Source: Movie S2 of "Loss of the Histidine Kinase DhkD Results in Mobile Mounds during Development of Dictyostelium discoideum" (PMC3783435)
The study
Histidine kinases are receptors that sense signals and start phosphorelays; in Dictyostelium those characterized so far act on cAMP levels. The authors disrupt the dhkD gene and compare multicellular development of the null strain with that of its parent, Ax4, after starvation.

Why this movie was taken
It shows the parental Ax4 strain, with dhkD intact, as the comparison for a matching movie of dhkD null cells. Cells were grown on bacteria, harvested and plated for development. Only 3 to 5 percent of the cells express GFP (white on black), so that individual cells can be followed; the other cells are unlabelled. GFP here marks no particular cell type. Single view, fluorescence light, 5X objective, one picture every 3 min, 51 frames covering about 2.5 h, beginning at the mound stage. A small clock is printed at top left but is hard to read; no scale bar is given.

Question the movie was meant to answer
In the parental strain, what do the multicellular structures, and the labelled cells within them, do over this period in position, shape and movement?

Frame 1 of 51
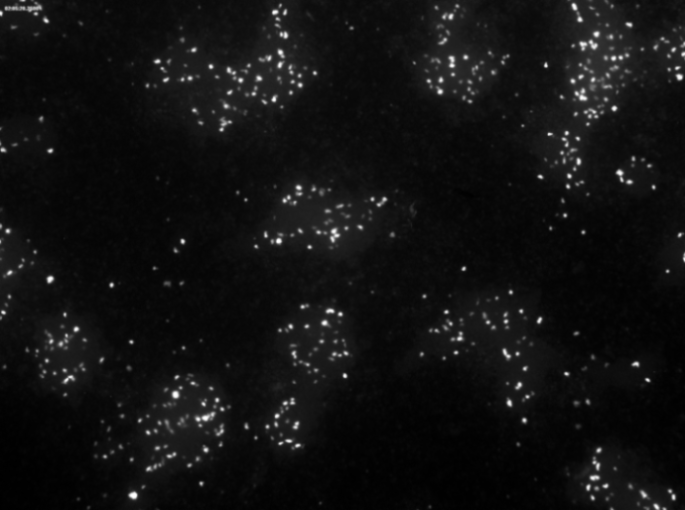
Starved Ax4 amoebae have stopped feeding and gathered into multicellular mounds, each made of many more cells than we can see, because only 3 to 5 percent carry GFP and the unlabelled majority shows only as a faint haze around them. From other work, starving cells relay pulses of extracellular cAMP, crawl toward its source and stick together; in the mound, prestalk and prespore cells differentiate and sort out, and a tip forms that elongates the mound into a finger or migrating slug and later directs culmination. Inside the cells, cAMP activates PKA, and histidine kinase phosphorelays tune that level, largely through the phosphodiesterase RegA. DhkD is intact here, so this strain sets the normal course against which the null will be judged; GFP reports where cells are, not their fate.

At this moment the aggregates are loose and irregular. Some are rounded, others elongated, lobed or joined by narrow necks, which probably reflects late streams still feeding in or large aggregates splitting up. Labelled cells are scattered through most of them, with a few ring-like arrangements, and some single cells remain outside, perhaps stragglers. No tip can be made out, and a still frame cannot show whether the cells are rotating or streaming.

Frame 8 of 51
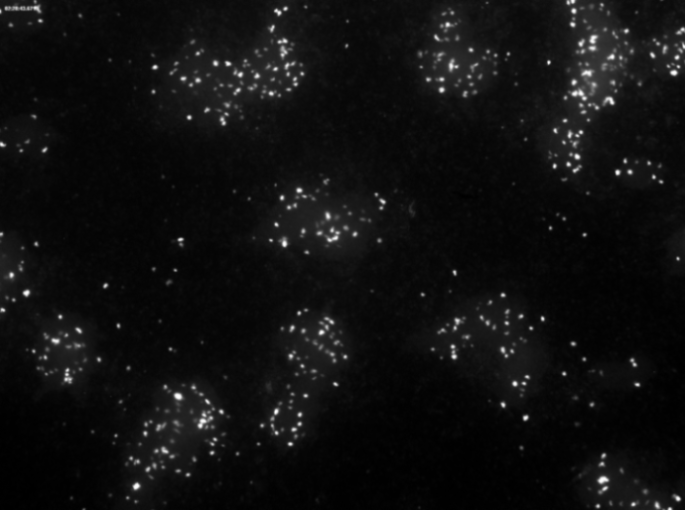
Over these roughly 21 minutes the mounds tighten in place rather than migrate. Labelled cells scattered beside the large lower-left mound draw in toward its flank, the lower lobe of the long upper-right aggregate becomes more compact, and labelled cells in the central mound bunch near its middle. This is probably late chemotaxis toward cAMP plus cell–cell adhesion, though the frames show neither signal directly.

Cells rearrange locally, but no mound circulates as a whole. Most in-focus labelled cells can be followed from one frame to the next: they creep about a third of their own width in 3 min, with no net turning around the mound. In other work, mound cells can rotate for hours (PMC9623536), so either that has not begun here or it is confined to cells out of focus. In the small lower aggregate, the open arc of labelled cells closes into an oval around an unlabelled centre, which could be a local circular arrangement or chance sparse labelling. Outlying cells mill about by only a cell width or two, so not all stragglers are being recruited. No tip or finger is visible yet.

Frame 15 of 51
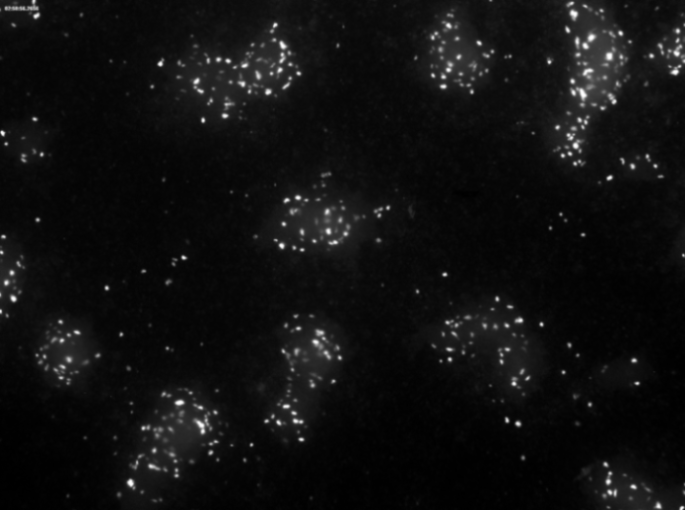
The mounds keep consolidating in place, drawing in their extensions and smoothing toward rounder bodies. The upper central-right mound absorbs its narrow top lobe into one tapered body. The trail above the upper double aggregate shortens as its right lobe becomes more compact, and the lower lobe of the long upper-right aggregate shrinks into a tighter body, still joined to the main mass by a narrow neck of labelled cells. Adhesion and continuing chemotaxis to cAMP would explain this, though neither is seen directly.

Inside, labelled cells reshuffle slowly. In the central mound they become arranged along a curved margin on one side, but in-focus cells there make small steps in mixed directions with no net turning, so the curve looks like an arrangement rather than a circulating stream. The oval in the small lower aggregate breaks up and labelled cells now occupy its centre, so that pattern was transient rather than a stable ring. The brightest spot in the lower-left mound still barely moves.

Recruitment remains incomplete: loose cells between mounds meet, part and change neighbours without joining any. No clear tip has appeared.

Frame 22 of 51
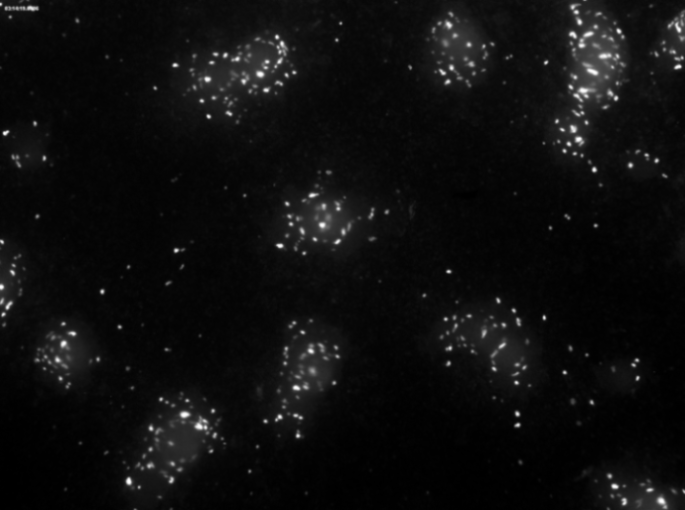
The mounds are still gathering themselves in, most clearly in the lower central double aggregate, where the smaller lobe is being drawn into the larger. One bright labelled cell or clump in the neck moves steadily to the larger lobe's base, and the gap between lobes largely disappears while a thin tail remains behind. Continued chemotaxis toward the larger mass, helped by adhesion, would probably produce this directed movement.

Inside several mounds the cells look more ordered. In the central mound, a blurred inner group becomes surrounded by an arc of labelled cells, some elongated along the arc; in the upper-right mound, several lie across its long axis. Elongation like this can mark polarised cells crawling around a mound, as described in other Dictyostelium mounds, yet the arc cells keep nearly the same places from frame to frame and no mound shows more than a very slight net turn. Motion during the exposure is an unlikely cause, since cells creep well under a cell width in 3 min; neighbours lying end to end or the curved mound surface could also stretch the outlines. The blurred central cells may sit higher, as if the mound is doming upward, though no distinct tip or finger is visible. Several outlying cells still remain unrecruited.

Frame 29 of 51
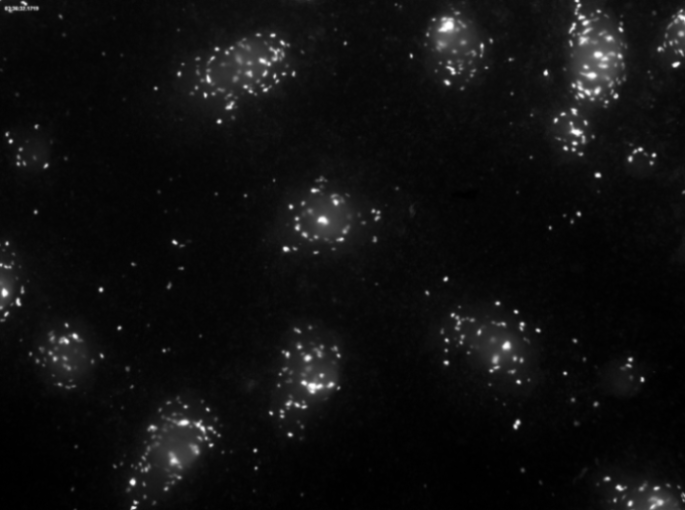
The mounds are shifting from gathering in to organising themselves, and several develop a compact focus of labelled cells. In the central mound, the inner group merges into one bright spot that holds its place, ringed by labelled cells; the lower-right mound's elongated cells give way to bright central spots. The upper central-right mound gains a bright patch near one end, and the lower-left one a spot inside its margin. Because GFP marks no cell type, these foci more likely reflect cells piling up, perhaps as early tips rising toward the viewer, than a sorted prestalk group; chance clumping of labelled cells remains possible, and no projecting tip is clear.

The upper double aggregate fuses into one oval. By contrast, the long upper-right aggregate largely loses its neck, and its lower lobe rounds up as a separate body. Perhaps each now has its own signalling centre. The cells ringing the central focus stay put rather than circling it, and in-focus cells in the other mounds likewise shift locally without carrying the whole mound round.

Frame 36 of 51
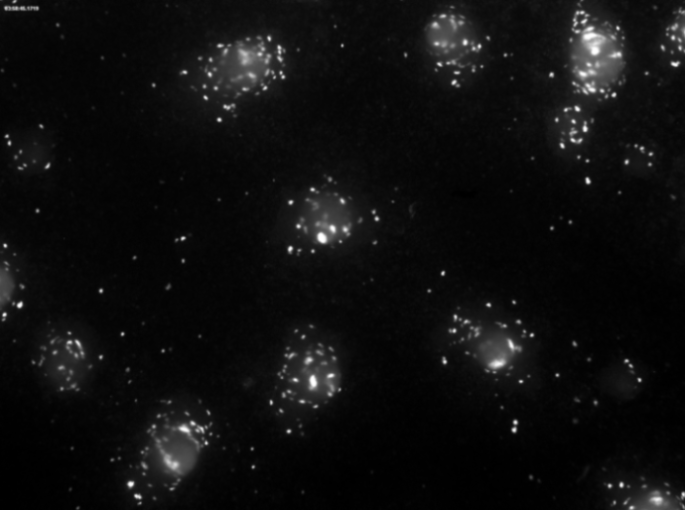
Several mounds now appear to be raising domes or early tips, a step from gathering in toward vertical growth. In the lower-right mound, the central spots give way to a smooth, rounded, glowing body edged by bright labelled cells; the lower-left mound forms a similar one, flanked by a line of labelled cells that is clear only at the end, and so does the mound at the left edge. The glow probably comes from a thicker, raised cell mass blurred above the focal plane, so height is inferred, and no finger is visible. In other work, the tip forms as prestalk cells collect at the top and then acts as an organising centre; this GFP cannot show that sorting.

Not every earlier focus was a stable centre: the upper central-right patch disperses around a hazy dome, and in the last few frames the central mound's bright spot stretches and fades while a new one brightens at its margin. Meanwhile the lower central aggregate draws in much of its tail. The small upper-right lobe stays separate, its central cluster opening into a loose ring. The sharply focused cells at the mound bases still show no net turning that would mean rotation, and outlying cells mill about by about a cell width without joining.

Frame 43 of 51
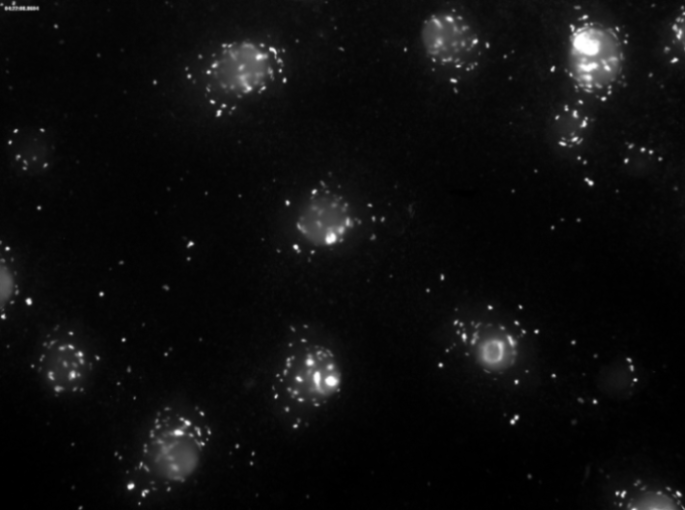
Mounds appear to be pushing tips upward, at different rates. The lower-right mound changes fastest: a bright spot at the edge of its dome moves inward and becomes a compact ring, which then dims sharply within 3 min while spreading only a little. The likeliest reading is a labelled cell or small clump carried up on a rising tip, since defocus turns a small bright source into a ring; a true circle of cells at the apex is possible. The upper central-right mound gives the plainest outline of growth: its smooth dome begins to bulge past the sharply focused cells on one side, as if a blunt tip is leaning outward. Cell movement and adhesion probably drive this extension, with cAMP organising it from the tip, though neither signal is visible.

The upper-right mound's focus enlarges into a broad, bright patch near one end, consistent with cells collecting or rising there. In the lower-left mound, the bright streak gathers at the dome's edge and then fades, leaving a smooth dome, perhaps as those cells leave focus. The central mound's bright cells line up along its margin, then bunch again, and it looks less advanced. Bases stay put, outliers remain unrecruited, and the cells around the bases keep their places instead of rotating.

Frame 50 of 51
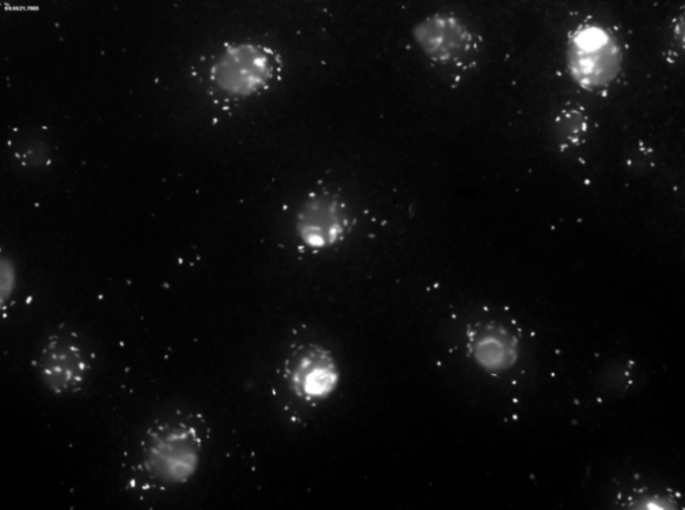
The upper central-right mound now shows a tip in outline: its smooth dome becomes a blunt, hazy nose that leans past the ring of base cells and lengthens by roughly two to three cell widths in about 20 minutes. Those base cells stay in place, so a new axis is growing out rather than the mound crawling off.

The lower central mound joins those that seem to be building a tip. Its separate bright spots draw together, then within about 10 minutes become one broad, blurred patch at one side. The patch's total signal rises by about two thirds from the start of the interval, which blurring alone would not do, so more labelled cells are probably massing there as it rises. The upper-right mound's patch also broadens and rounds up at its end.

In the lower-right mound, the ring briefly brightens, then widens and fades into a faint, off-centre arc. Its total light changes little during the final spreading, as expected if a labelled source is carried farther out of focus; another labelled cell entering the tip may explain the rebrightening.

The central mound's marginal cells split, and one group grows into a bright spot, perhaps a later tip. Timing therefore differs between neighbouring mounds. Bases barely move and do not rotate, many outliers remain unrecruited, and no slug has formed.

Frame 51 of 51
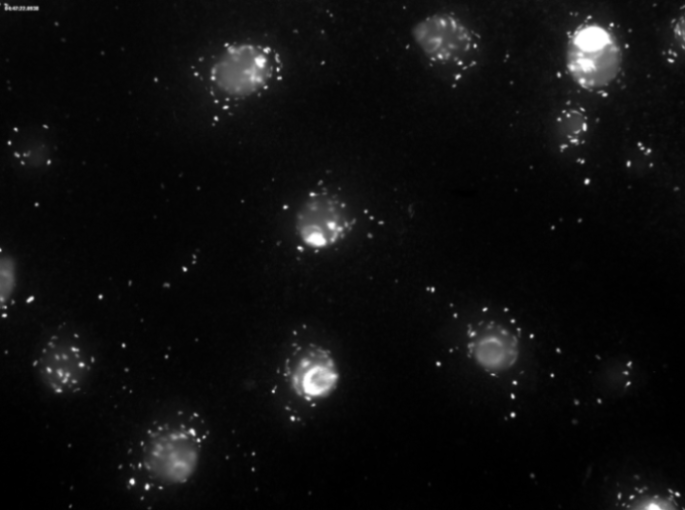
The parental mounds end the movie still building tips. In these last 3 minutes the clearest change is in the lower central mound, where the broad patch of labelled cells opens into a thick crescent around a dimmer centre, while cells around the base stay nearly in place. The lower-right mound earlier went from spot to ring, so this could be the same step: a labelled clump rising out of focus on a tip, or cells curving around its apex. One interval cannot separate these.

The upper central-right mound keeps its blunt nose leaning out beyond its base, the one tip visible in outline rather than inferred from blur. In the lower-left mound, streaks across the dome give way to blurred spots, so that alignment was brief and is no sign of lasting rotation. The upper-right and central foci hold their places, and outlying cells shift only slightly.

Overall, Ax4 aggregates compacted in place without rotating as a whole, then most domed or began tips at different times; no slug or fruiting body is visible. That sets the baseline for the null, but says nothing directly about DhkD or cAMP.

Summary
Starved Ax4 amoebae gather into mounds and then reorganise. From other work, cAMP relay and cell adhesion draw cells in, and sorted prestalk cells form an organising tip (PMC6478855); none of these signals is visible here. Times come from frame number because the printed clock is hard to read.

From 0 to about 42 min, irregular, lobed aggregates tightened in place, drawing in extensions. By about 84 min most bodies were rounder: the upper double aggregate had fused, the long upper-right one had pinched off its lower lobe, and compact foci of labelled cells appeared in several mounds. Not all foci lasted.

From about 105 min, smooth, hazy bodies edged by sharper cells suggested doming. By about 126 min the lower-right mound showed a bright ring, probably a labelled clump rising out of focus on an early tip. Over the last 25 min the upper central-right dome grew into a blunt nose leaning three to four cell widths farther out, the clearest tip in the movie. By 150 min the ring had widened and faded, the lower central mound had a crescent, and the upper-right and central foci had grown. Bases stayed nearly fixed.

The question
The movie answers most of this. Position and outline are clear: parental mounds compact, round up and stay where they formed (frames 1, 15, 29, 51), and one visibly extends a blunt tip (frames 43–51); no slug or fruiting body appears. Labelled cells move inward, reshuffle, and in several mounds concentrate in foci while others remain around the base (frames 29, 43, 51). In the other mounds, upward growth is likely but inferred from blur and haze, since there is one view from above (frames 36–51). In-focus cells can be followed between frames: they creep roughly a third of a cell width per 3 min, with no sustained whole-mound rotation. Cells blurred inside or above the mound are less well resolved. In the matching null movie, by contrast, aggregates stretch, leave trails of cells and travel about their own diameter, and cells usually move too far between frames to be matched. That contrast fits a role for DhkD in settling the mound, but cannot show how it acts.

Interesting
The labelled mound cells in focus do not rotate, although other work describes hours of rotation in mounds (PMC9623536). Rotation may be limited to inner cells, occur at another time, or depend on conditions. Confidence is high for cells in focus, low for those above. Confocal imaging every 15–30 s would test this.

Small aggregates seem to lag. The detached upper-right lobe and the smallest bodies show no bright dome at 150 min, and the small mound at lower left only begins to brighten late. A minimum size may be needed for tip formation, or thin mounds may simply glow less. Confidence is moderate. Plating at different densities and measuring height in side view would test this.

Labelled cells gather into intense foci, notably in the upper-right and lower central mounds, where total signal rises, although GFP should mark cells at random. Control cells with high expression of a plain fluorescent protein did not collect at the tip in one study (PMC9623536). They may sort by physiological state, or a thick tip may overlap them or gather light. Confidence is low. Mix GFP and RFP cells of the same strain, swap labels, and add prestalk reporters with confocal stacks.

A collar of sharply focused cells persists around domed mounds, and many outliers are never recruited. In other work up to 15% of starved cells stay out of aggregates (PMC4184345), so the outliers could be such cells, late arrivals, or poor responders to cAMP. Their presence is fairly certain, their identity is not. Longer tracking with a cAMP sensor and local cAMP release would distinguish these.

